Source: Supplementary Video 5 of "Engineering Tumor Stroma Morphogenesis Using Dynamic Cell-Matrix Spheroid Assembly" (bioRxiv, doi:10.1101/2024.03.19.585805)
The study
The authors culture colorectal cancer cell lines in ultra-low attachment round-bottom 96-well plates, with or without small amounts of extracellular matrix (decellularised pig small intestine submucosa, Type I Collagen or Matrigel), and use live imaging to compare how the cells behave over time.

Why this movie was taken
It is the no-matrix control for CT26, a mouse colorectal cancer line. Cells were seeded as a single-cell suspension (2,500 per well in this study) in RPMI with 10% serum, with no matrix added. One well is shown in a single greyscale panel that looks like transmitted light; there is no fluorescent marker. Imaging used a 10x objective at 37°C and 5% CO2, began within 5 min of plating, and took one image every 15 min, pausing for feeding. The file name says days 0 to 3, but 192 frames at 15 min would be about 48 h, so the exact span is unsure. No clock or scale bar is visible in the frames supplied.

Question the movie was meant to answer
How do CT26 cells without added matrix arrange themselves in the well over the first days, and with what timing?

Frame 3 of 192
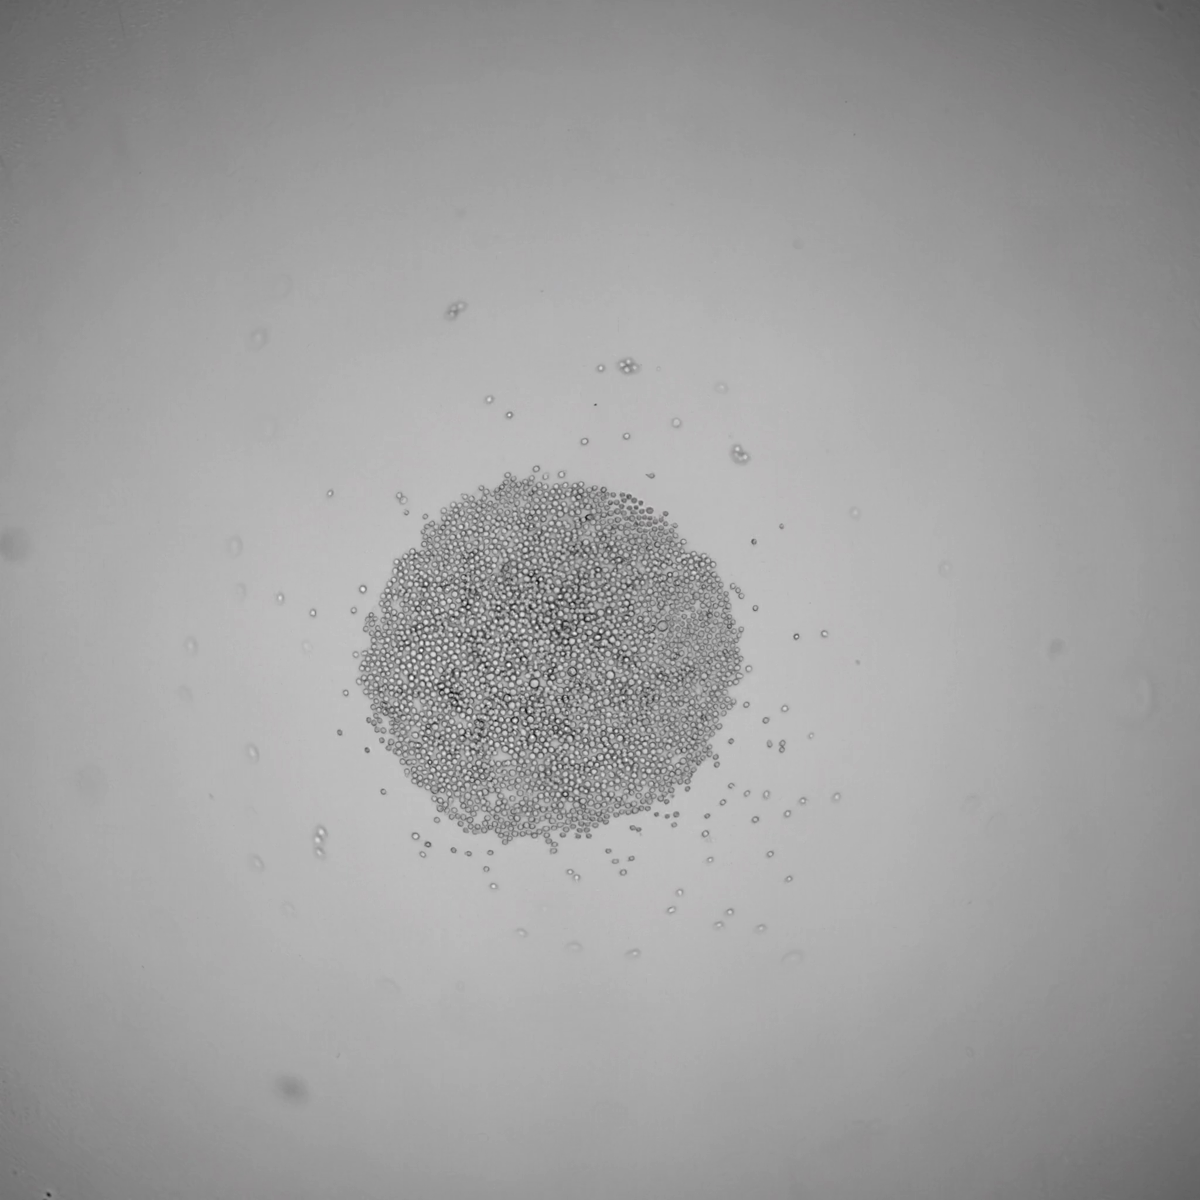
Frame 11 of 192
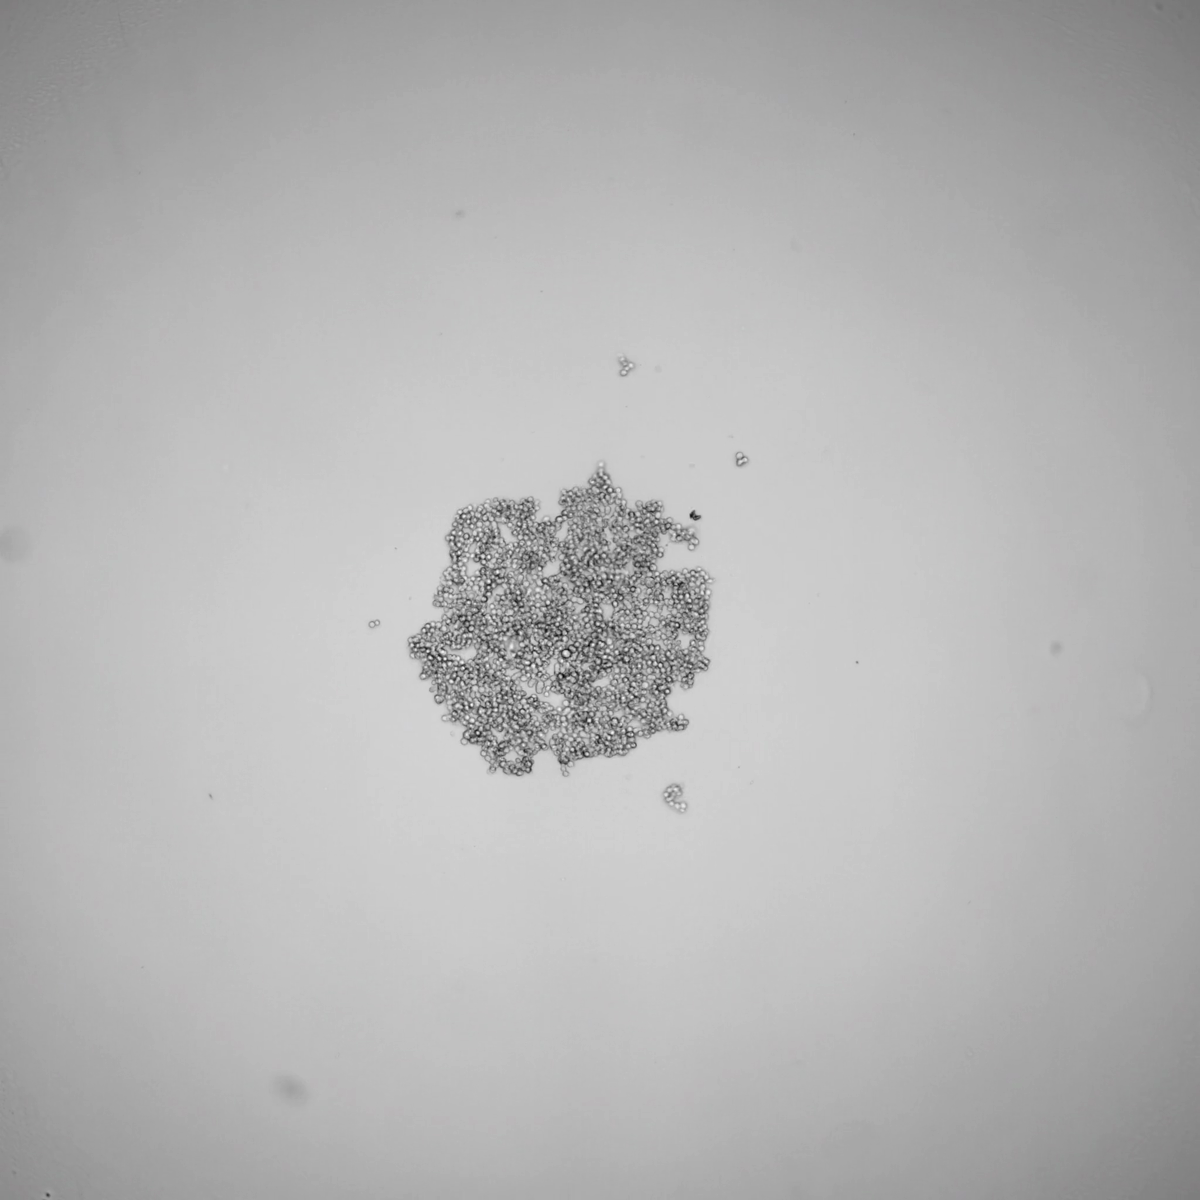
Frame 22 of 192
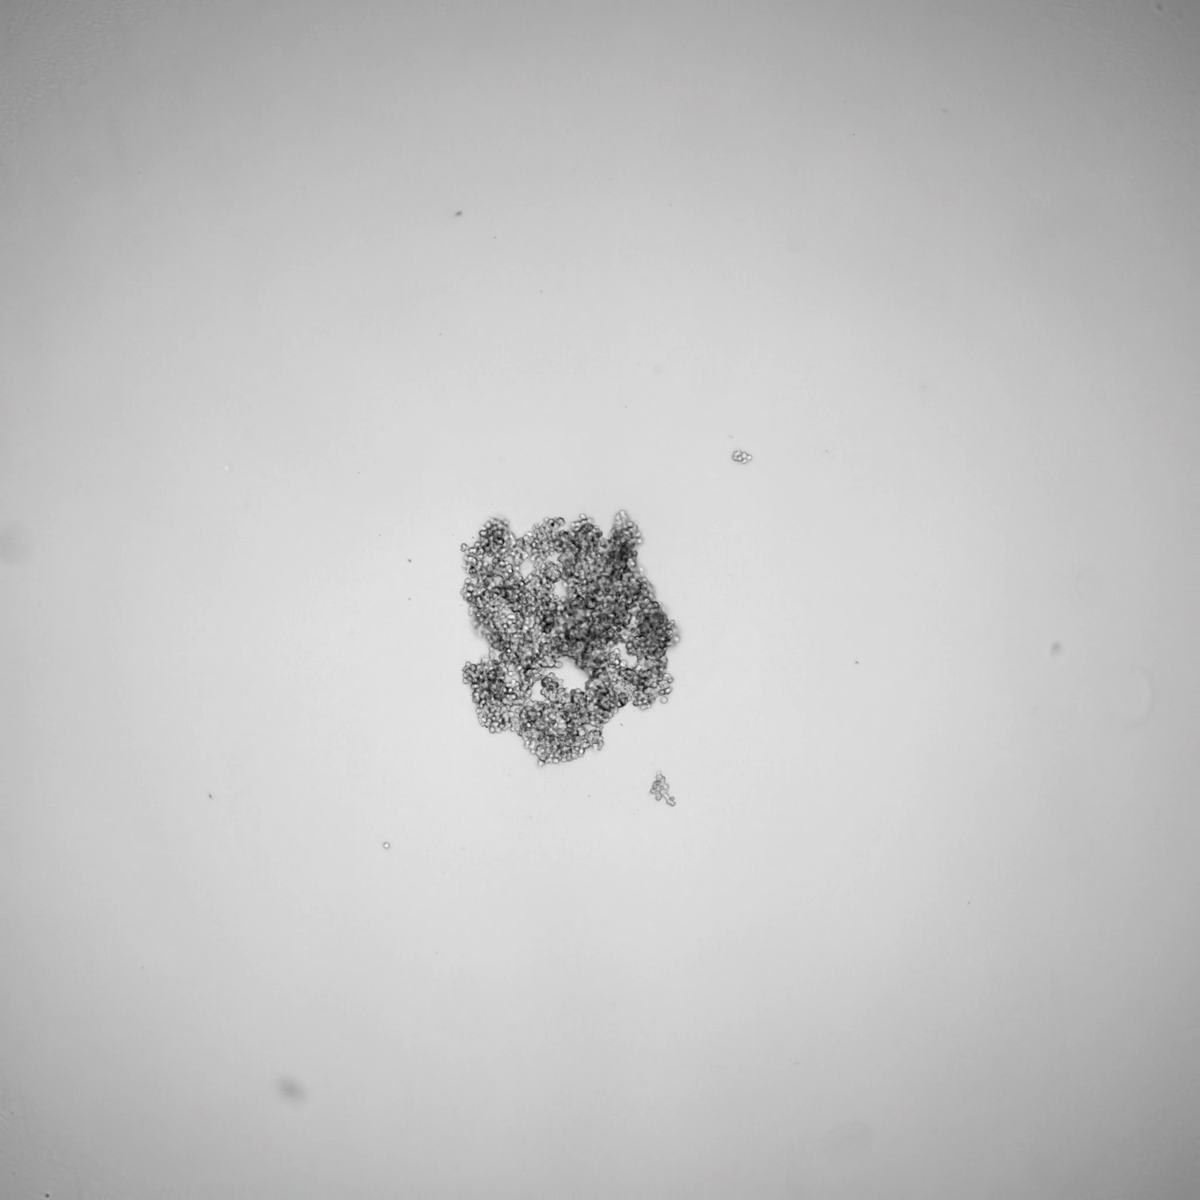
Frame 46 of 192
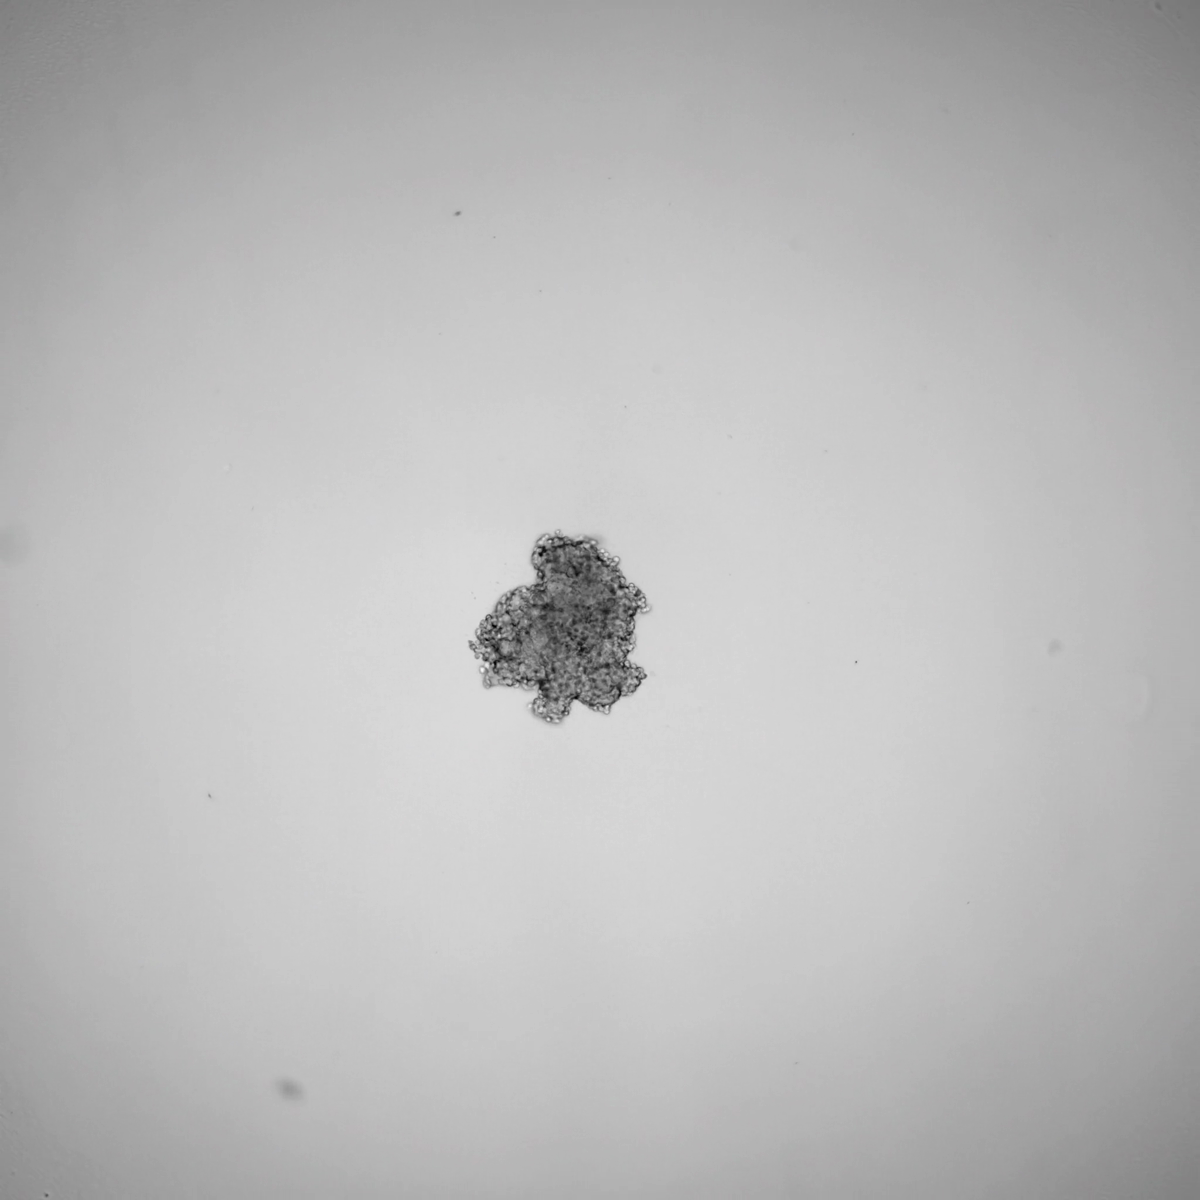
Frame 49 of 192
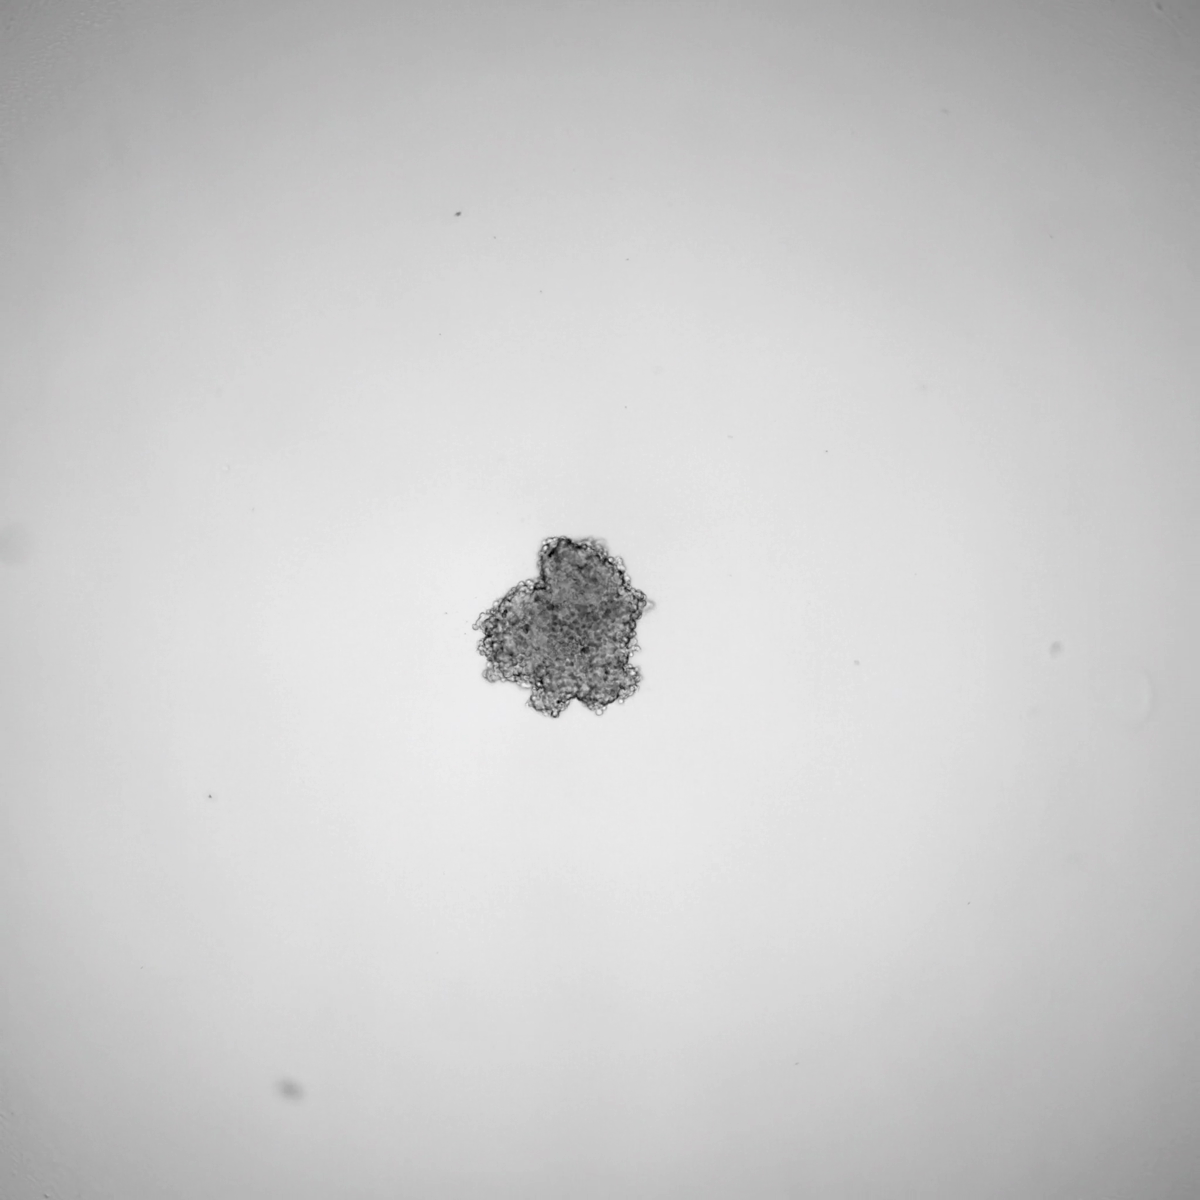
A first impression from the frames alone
The compact mass looks too wide to be a solid sphere made from the cells in the disc, so it may be a lens that thickens late. Seen: the disc at frame 3 shows individually outlined cells, as in about one layer, and the compact mass at frames 46-73 is still a little under half its diameter. Established geometry: 2,500 equal cells in a close-packed single layer make a disc roughly 50 cells across, but a solid sphere roughly 14 across, a nearly fourfold difference that depends only weakly on cell number. Inference: less than one population doubling by about 18 h cannot close a several-fold volume gap. Either the mass is strongly flattened, it holds much fluid or void space, or the disc was about three layers deep. A flattened mass would undermine the isotropic growth estimate in notes 8 and 9. It would also offer another reason for the late dark centre: the middle doming upward while the outline grows slowly. The scales are rough readings from the frames.

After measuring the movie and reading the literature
Day-one tumour clump may be flatter than a ball
In one well of mouse colon cancer cells, the starting disc seems to hold too few cells to fill a solid ball as wide as the clump seen a day later, so the clump is probably flatter than a ball, but its height was never imaged and the flattened stage is already known from another cell line.

The test that would settle this, a side view or z-stack at about 24 hours, cannot be run on these movies. What follows is a measured outline and count, and an inferred height, in one CT26 well.

Cells fall to the bottom, form a disc, and the disc shrinks to a clump a little under half as wide. The disc at frame 3 is about 371 px wide with single cells outlined across it. I counted 2,356, a lower bound, near the stated 2,500; those cells would cover roughly 0.9-1.5 of the disc area depending on their size. So the disc is about one layer, not three. The clump's narrowest width is 160-170 px, while a solid ball of 2,500 cells of 7 px would be 95-110 px.

One premise needs correcting: matched by eye to Fig. 3b, a frame is about 23 minutes, so the compact frames are about 17-28 h old and one division may have occurred. Allowing for this, height is about a third of width with cells of 5.4-7.6 px. The result leans on cell size: with sizes up to 9 px the median is 0.45 and a near-sphere occurs in 15% of draws. By day 3 a sphere is well within range.

Other measurements are mixed. As a sphere at day 1, each CT26 cell would have 1.8-4.1 times its day 7 space, but MC38 gives 1.2-2.75 and HT-29 0.36-0.83, against the idea. The disc and shrinkage repeat in 3 of 3 cells-alone movies, but flattening is weaker in HT-29 and weakest in MC38. The optical profile cannot tell a lens from a ball. I put flattening in this well at about 70%.

Late doming as the reason for the dark centre fares worse in CT26: over frames 160-192 the core darkens while the shell hardly changes. That pattern is seen in 1 of 3 cells-alone movies; in MC38 the shell darkens too. Its cause is untested and grey levels are uncalibrated.

I found no height or flattening of these aggregates in the source text, Figs 2-4, S2c-f or S4f-g. Side-view imaging of DU 145 already shows a thin disc gaining height, with height/width about 0.5 near 30 h in denser wells and 0.99 by 60 h at 2,500 cells. What is left is a likely, unproven CT26 case, useful mainly as a caution about volumes computed from widths between days 1 and 3.

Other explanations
1) A sphere built from larger or swollen cells (8-9 px) plus about one division. For: blurred cell edges; chance of height/width above 0.8 is 24-64% at those sizes. Against: nearest-neighbour spacing 5.8 px. About 15%.
2) Many more cells in the well, several layers deep. For: overlapped centre; count is a lower bound; 6,000-7,500 cells allow a sphere in 57% of draws. Against: single outlines across the disc, 2,356 counted, 2,500 stated. About 8%.
3) A sphere with large voids or fluid. For: holes in the sheet at frames 12-28. Against: no bright gaps by frames 64-73. About 7%.
4) Outline drawn too wide: the two outlines differ by about 5%; rejected.
5) Late dark centre from doming alone: disfavoured in CT26 as the shell hardly darkens; not excluded in MC38, where both darken. Grey levels are uncalibrated.

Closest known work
Nearest: PMC11820107 (opened; eLife 2025), side-view imaging of DU 145 aggregates in agarose wells. Same: thin cell disc packs, width falls as height rises; height/width 0.54 at 33 h (10,000 cells) and 0.49 at 28 h (20,000 cells); dark core linked to thickness. Differs: prostate line, agarose wells, height measured. At the matching 2,500 seeding it reaches 0.99 by 60 h with a dark core at 48-60 h; I did not read a day 1 ratio for that seeding, so the low ratios are for denser wells. LEFT AS NEW: only a likely CT26 case in round-bottom ULA wells, by inference.
PMC11327450 (opened): HT-29 in ULA plates irregular on days 1-2, compact and round by day 3, from 2D outlines; no height in passages read.
PMC4131917 (opened): spheroid volume assay in round-bottom plates; no flattening test in passages read.
PMC6361217 (abstract only): phases of spheroid formation.

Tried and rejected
Optical density as a thickness gauge: integrated value falls from 31,837 (frame 3) to about 14,500 (frame 52) with cells conserved, so it does not track material. Radial profile to tell lens from sphere: every uniform ellipsoid gives the same ratio. Narrow cell-size range alone: too confident (1.4% versus 15% with the wide range). Day 7 space per cell as a general support: fails in HT-29. Speck and ring staying on the visible face as evidence for lying flat: dropped, since a ball could also stay put. Detector in a check marked background in frame 1; those counts were dropped. A check returned nothing. Repeated frames: none. MC38 frame 46 and CT26 SIS frame 192 are out of focus and not used.

